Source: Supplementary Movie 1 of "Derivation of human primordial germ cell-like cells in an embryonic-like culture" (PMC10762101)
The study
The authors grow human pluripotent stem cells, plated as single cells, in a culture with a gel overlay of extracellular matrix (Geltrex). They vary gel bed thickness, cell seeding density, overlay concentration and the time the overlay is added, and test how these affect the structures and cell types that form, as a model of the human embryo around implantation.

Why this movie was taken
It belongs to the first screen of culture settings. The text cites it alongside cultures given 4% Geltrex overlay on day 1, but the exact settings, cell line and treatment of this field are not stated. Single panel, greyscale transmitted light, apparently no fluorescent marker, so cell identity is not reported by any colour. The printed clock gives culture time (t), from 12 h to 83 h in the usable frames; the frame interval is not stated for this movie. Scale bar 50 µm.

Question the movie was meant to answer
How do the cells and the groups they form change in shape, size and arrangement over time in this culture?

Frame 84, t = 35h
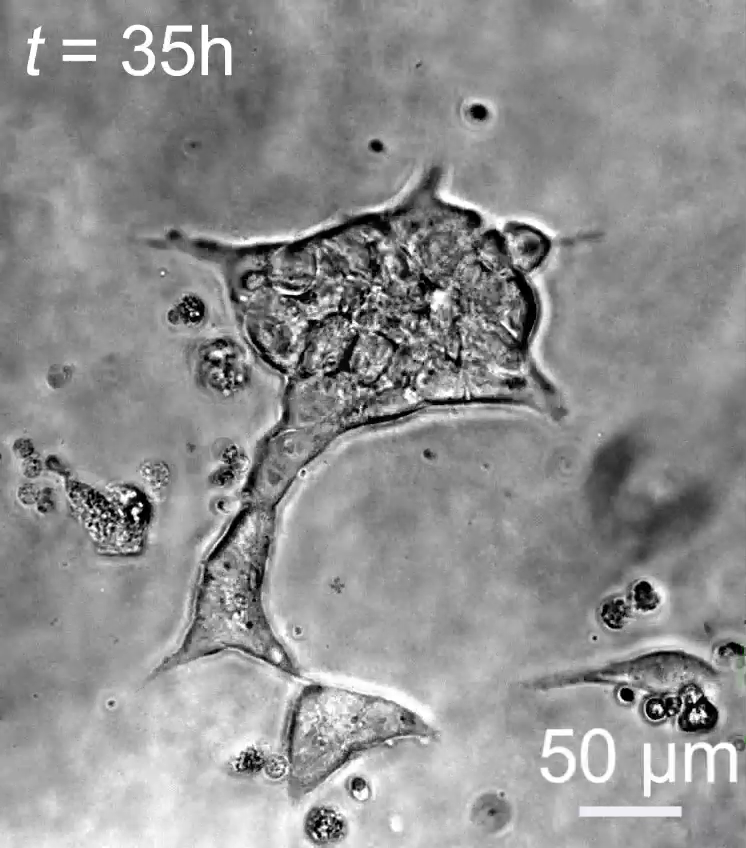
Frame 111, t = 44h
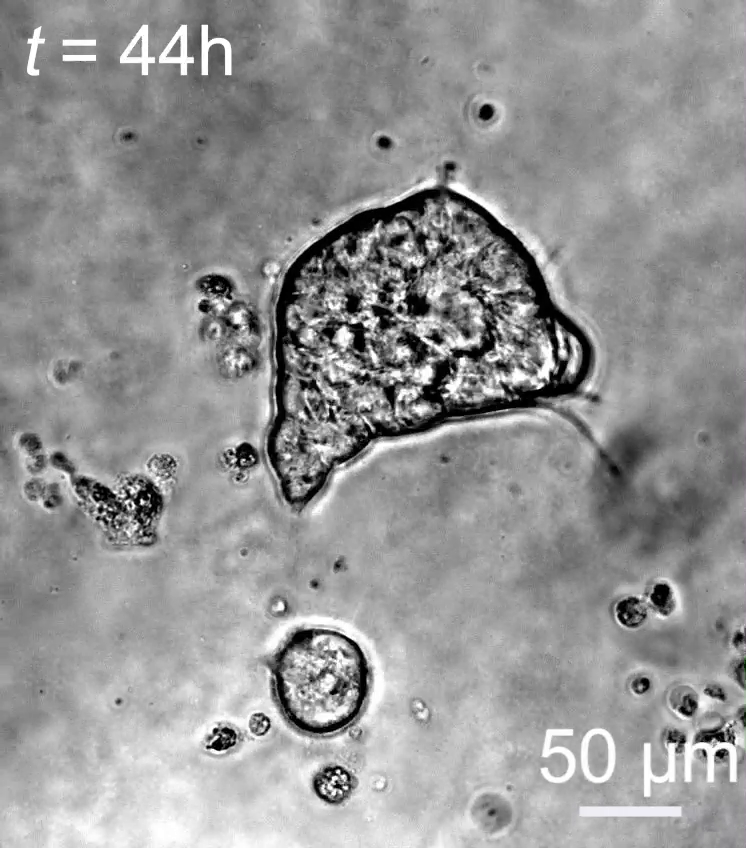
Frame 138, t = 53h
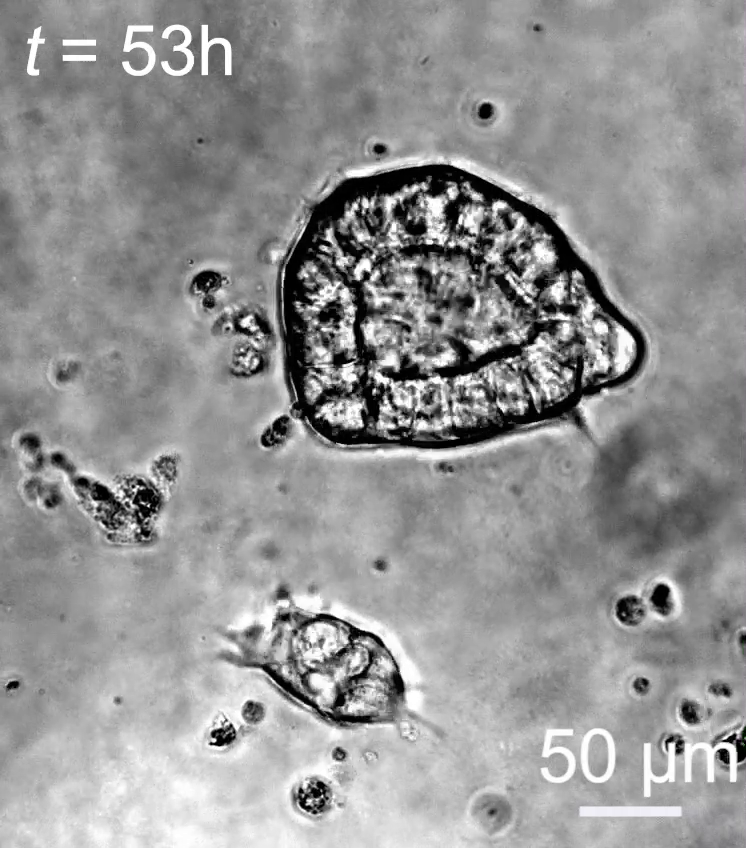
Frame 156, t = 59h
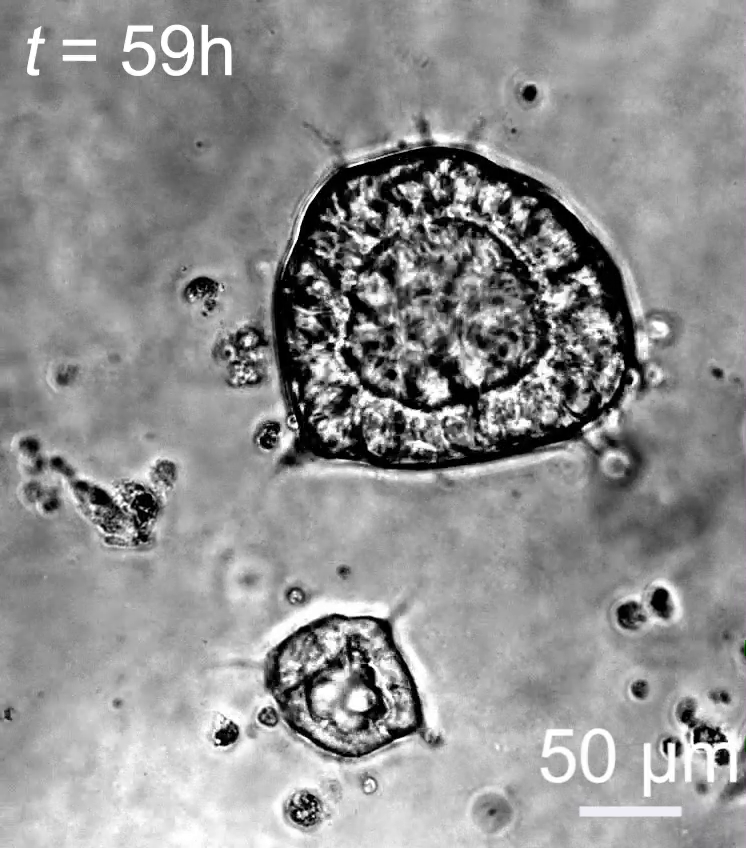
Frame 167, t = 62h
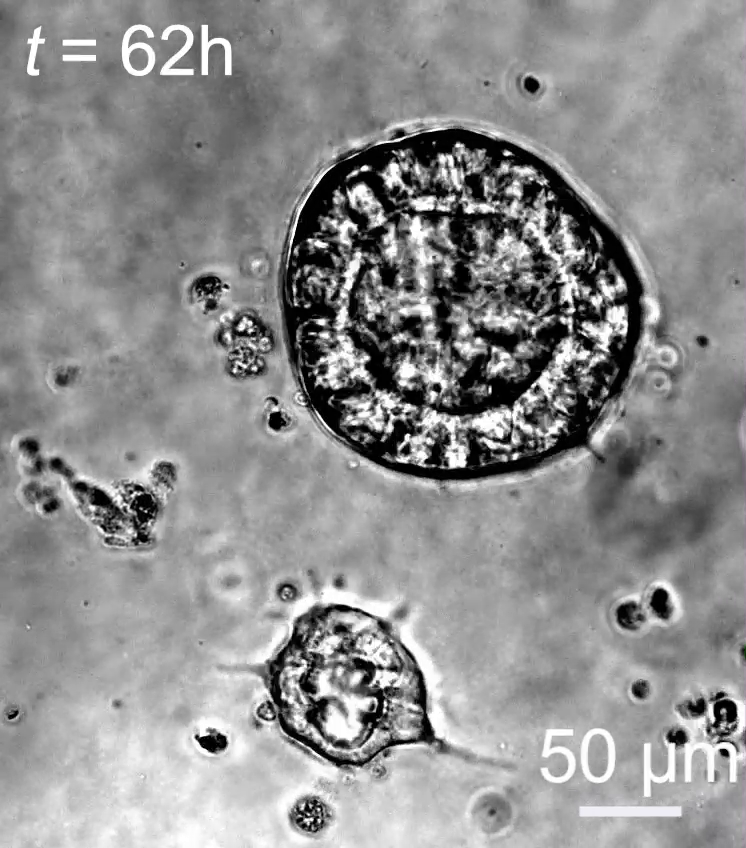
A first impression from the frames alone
Cells of one continuous chain join different epithelia depending on which side of the break they end up: a tall radial wall or a thin arched wall. Seen: at 35-40 h the chain links both ends. The upper chain cells are pulled into the main group, still look like broad flat cells at its lower-left corner at 44 h, and that corner is part of a thick radially aligned wall by about 50-53 h. The few cells below the parted link form a cyst whose arch is thin with elongated cells by 77 h. Known: related cultures give columnar epiblast-like and squamous amnion-like cysts, with plating density shifting the balance. Inference: the two outcomes arise about 100 µm apart in the same medium, overlay and gel, which favours local group size, tension or geometry over a global cue. The upper chain cells act as an internal control because they came from the same strand. No marker shows fate, and cells were not individually tracked into the wall.

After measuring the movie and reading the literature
Stem cells from one strand join two cysts
In one field of human stem cells, a thin bridge of cells snapped; cells on one side were drawn into a large group that became a thick-walled hollow ball, while the few left on the other side formed a small, thinner-walled one, but no single cell could be followed to learn what it became.

When human pluripotent stem cells grow under a gel overlay, some groups become hollow balls with tall, undifferentiated cells and others thin-walled, amnion-like balls. This movie holds one of each. The first reader proposed that cells of one strand join both. The deciding test is to follow those cells into the wall. I tried it on 21 consecutive frames and followed none: cell borders in the corner are clear only at frame 112. There is one break in one movie and no fate marker.

The events themselves are real. Between 35 and 43 h the upper part of the strand withdraws about 65-70 µm into the large group, the link thins to a thread, and it parts at about frames 108-110. A cell body in the thread goes to the lower group. Broad, flat cells fill the large group's lower-left corner until about frame 120; the same corner is contrasty wall from about 121-126 and radially striped by 155-165. The large cyst keeps a wall of about 35-43 µm. The small one is uneven, about 10-24 µm at frame 150 and 10-15 µm along its upper arch at 216.

The strand's history needs correcting. The groups start apart, with a thin process that is lost or barely visible at frames 29-35. A cell of the low group rounds, appears as two, moves up and helps form the bridge at 41-45. The strand pinches at frame 73 and re-joins. Absorbed cells therefore come mostly from the low group, which would make a better internal comparison if they could be followed.

The likeliest cause, about even odds, is local crowding: the groups differ about 12-fold in projected area. Squamous cysts become rarer with denser seeding on all three bed thicknesses in the source paper and in the lab's earlier culture. In flat culture, a scratch in a dense sheet turns on an amnion gene at its edge. Against this, bed thickness has a much larger effect in the same plot, and dish density is not group size. Mechanical stretch, early differences between groups, loss of the absorbed cells and later conversion of the large cyst remain possible. My texture index failed its own check and supports nothing.

The authors present this movie as showing both cyst types. I found no mention of the bridge or break in the passages and figures opened. What is left as new is one suggestive case of a known density effect, useful as a prompt for tracking and laser cuts.

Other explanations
1. Thin wall mainly mechanical: few cells around a growing lumen, held to the bed by spikes. For: the lumen grows from about 10 to 80-90 µm and parts of the arch thin from about 20 to 10-15 µm. Against: the main lumen grows without thinning of its wall, and parts of the small wall are already about 10 µm at frame 150. About 0.2; may act with the size rule.

2. Cells differed before the break. For: the groups start apart; the source reports ISL1+ cells by 24 h (Fig 3a seen), though its standard culture gets overlay at 2 h; lower-right cells shed dead fragments at frames 40-42. Against: absorbed cells came largely from the same low group and their corner ends as thick wall, which counts only if they stayed. About 0.2.

3. Absorbed cells did not become columnar: displaced, diluted or lost. For: 0 tracked cells; borders seen only at frame 112; round body on the rim at 127; debris beside the corner. Against: that debris was beside the strand before the corner formed; no clear extrusion in the 21 consecutive frames. About 0.35 that few or none became columnar. This concerns the internal control, not the two outcomes.

4. Local bed thickness or focus differs. For: bed thickness is the strongest variable in Fig 1b; one plane only. Against: gap only about 40 µm. Bed thickness was not measurable. About 0.1.

5. Two stages of one path: related cysts often go from columnar to squamous (PMC5547056), and the movie ends at 83 h, before the day 5 scoring. Against: the small cyst shows no earlier columnar stage. Not excluded.

The values for 1, 2, 4 and the size rule are rough and 3 and 5 are separate questions.

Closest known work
Nearest: PMC5547056 (opened), same lab, related 3D culture. Same: columnar versus squamous cysts, strong effect of plating density, coexisting types; most cysts go columnar to squamous; discussion raises crowding hiding receptors. Differs: dish-wide density, no group that breaks and no cells shared between two cysts in the passages read.

PMC10906920 (opened): 2D differentiation with added factors. Same: density restrains amnion fate and a scratch releases it locally. Differs: sheets, amnion versus surface ectoderm, no lumen or wall shape.

PMC10762101 (source, opened): same movie and both cyst forms; no cell origin.

PMC9627701 (opened, a check, passages only): amnion-like spheres; no size or break comparison found.

PMC7614365 (not opened, abstract): marmoset epiblast- and amnion-spheroids set by signals.

Left as new: only that, in one case, cells of one small founder group appear to go to both sides of a rupture and end in places with different walls.

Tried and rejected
Frame-by-frame following of corner cells failed: 0 cells followed past frame 112. Automatic local-contrast segmentation merged both structures and debris; not used for small-cyst size. A corner-versus-rest texture and radial index was noisy, had the wrong corner point in early frames, and gave a similar contrast ratio when the corner was visibly flat (1.13 at frame 112) and when it was columnar (1.01 at 139); it does not support the corner change and fails its own positive check, so it is not evidence either way. Only its later areas are used, as rough values. Drift, repeated frames and flashes considered: only the lead-in is duplicated and static debris stays put. Searches for a report of one group breaking into two wall types found none, within openly licensed titles and abstracts only.

